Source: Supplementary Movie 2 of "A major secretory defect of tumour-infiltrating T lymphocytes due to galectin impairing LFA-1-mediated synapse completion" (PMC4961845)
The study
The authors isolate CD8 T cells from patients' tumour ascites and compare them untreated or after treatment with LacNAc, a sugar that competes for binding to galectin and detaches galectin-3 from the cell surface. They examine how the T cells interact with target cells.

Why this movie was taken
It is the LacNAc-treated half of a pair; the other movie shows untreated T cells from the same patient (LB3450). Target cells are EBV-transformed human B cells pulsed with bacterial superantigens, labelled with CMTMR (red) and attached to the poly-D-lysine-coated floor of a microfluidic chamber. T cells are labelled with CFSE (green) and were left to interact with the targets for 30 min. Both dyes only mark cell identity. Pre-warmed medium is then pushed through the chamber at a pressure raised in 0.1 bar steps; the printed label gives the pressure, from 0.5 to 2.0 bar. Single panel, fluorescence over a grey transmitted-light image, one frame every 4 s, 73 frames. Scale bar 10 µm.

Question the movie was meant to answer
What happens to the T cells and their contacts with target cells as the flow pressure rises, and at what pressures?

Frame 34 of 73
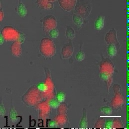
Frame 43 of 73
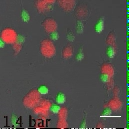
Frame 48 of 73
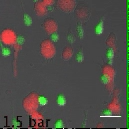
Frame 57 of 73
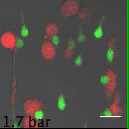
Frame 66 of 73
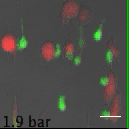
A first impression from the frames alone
A T cell travels about halfway round its target under flow without parting from it. Seen: after the cluster's upstream B cell is lost, the T cell moves from the upstream shoulder of the large B cell to its downstream side over about 70 s (1.4 to 1.7 bar). It stays compact and touching while the B cell shifts little. No T-cell strand to the floor is visible. Inference: the contact carries load yet moves laterally, as if bonds break behind and re-form ahead, or ligated receptors drift in a fluid B-cell membrane. A fixed synapse would be expected to hold, peel or break. Alternatives are rotation of the B cell with a fixed contact, active T-cell crawling, or simple sheltering in the target's wake. An untreated T cell also slides, so the sliding itself is not specific to LacNAc; how long the contact survives it might be.

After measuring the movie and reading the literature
T cell swings downstream around its partly turning target
In 3 of 8 measured T-cell/target pairs the T cell swung more than 100 degrees to the downstream side of its target under flow, and in the pair studied here the target seemed to turn about half as far, so sliding of the contact itself is not shown.

What cannot be settled comes first: the target carries no surface marks and no receptor or actin was blocked, so the cause of this movement is untested.

The movement is real. After the upstream B cell is lost, the T cell on the shoulder of the large B cell moves from 37° to about 151-155° from the upstream pole between frames 43 and 61, at 1.4 to 1.7 bar, without a resolved gap. That is about a third of a turn. T cell and target are both present at frame 61 and both gone at 62.

Did the contact slide? The target is not a fixed ball. With the T cell masked, its texture turns the same way by about 57° (35-77° at the larger radius, 11-71° at the smaller); four null cells gave medians from -17 to +19°, with extremes from -33 to +37°. Roughly half the travel may be turning or shearing of the target. The rest could be pivoting on a short hinge or migration of the contact. The other two swings show no measurable target turning, but with wide ranges, so the mixed explanation is claimed for one cell.

The swing is a minority behaviour: 3 of 8 measured contacts, 2 of 4 treated and 1 of 4 untreated. All three go with the flow and end near 145-155°. Two follow loss of an upstream cell; the third started while such a cell was still sinking onto it. Five contacts did not swing, and in two of them the target moved or stretched past a nearly still T cell. One untreated T cell stayed on the floor after its target left, and one lone T cell slipped about 21 pixels downstream. Floor anchorage therefore remains a serious rival. Against it, the focal T cell followed the target's curve sideways by about 7 pixels and vanished in the same 4 s as its target.

Drag explains the direction: the paper's model gives 1.31 beside a target and 0.74 behind it. The paper scores detachment pressure and treats positions as static; the focal pair is not arrowed. It shows that LacNAc raises LFA-1 mobility on T cells, without targets or flow, which makes a mobile contact plausible but does not test it. Theory for moving bonds exists (PMC9240675).

I judge this an ordinary mechanical reorientation. Contact sliding is possible and unproven, and no LacNAc effect can be claimed.

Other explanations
1. Lateral migration of the contact patch, about 15-20% as main cause in the focal cell. For: half the focal angle is unexplained, and the other 2 swings show no target turning. Against: ranges are wide; a pivot on a short tether looks the same. Untreated centre distance rose 10.6 to 13.5 px and gap to 2.8 px before loss; treated-2 looks hinged (f66-69).
2. T cell held by the floor and guided by the target or its wake, about 15%. Raised after checking: the untreated-top T cell stayed on the floor after its target left (f59 on), and a lone top-left T cell moved about 21 px downstream in f43-61 on a strand visible at f56. Supplementary Fig. 10c shows lone T cells hold to the slide. Against: the other three lone T cells moved about 0-7 px downstream; no focal strand is seen; the focal T cell vanishes in the same 4 s as its target. An unlabelled streak left on the floor has unknown owner.
3. Pure target rotation with fixed contact, about 5-10%. For: sign and timing. Against: upper bound 77° is below the T-cell angle; the B-cell lobe stays as the T cell leaves it at f43-48.
4. Active crawling, under 5%; direction always with flow in the 3 swings; no inhibitor used.
5. Artefact: rejected; neighbours stay put and frames differ throughout f41-63.

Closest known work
Nearest opened: PMC9240675 (passages), theory of fluid membranes separating by breaking or moving bonds, citing older cell-cell separation work in which bonds move; same idea, but no T cells and no travel round a target. PMC4961845 (source, opened): same movies, position-dependent drag, and LacNAc raising LFA-1 mobility on T cells without targets; the swing is not described. PMC5775504 (passages): T cells keep long moving contacts; active, not flow-driven. PMC4579401 (passages): engineered sliding ligands, no cells. Abstracts only: PMC5349612 (rotation tracking of rolling cells) and PMC9763627 (cross-bridge migration in red-cell doublets). Left as new: only the described swing of 3 T cells round targets under flow; its mechanism is not established. 9 searches found no such report; coverage is open PMC titles and abstracts.

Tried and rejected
Earlier statement that all three swings begin when an upstream cell is lost: wrong, 2 of 3. Earlier statement that lone T cells barely move: wrong for 1 of 4, which moved about 21 px. First rotation measure without T-cell mask gave +75 to +80° and was contaminated; replaced. Circle fit of the B cell grew to 13 px when a second red cell joined. Tracking of the bright-left conjugate and the pixel count of the focal upstream B cell failed and are not used. LacNAc effect on survival of the swing: 2 treated (one lost together with its target, one held to the end) against 1 untreated; not testable.

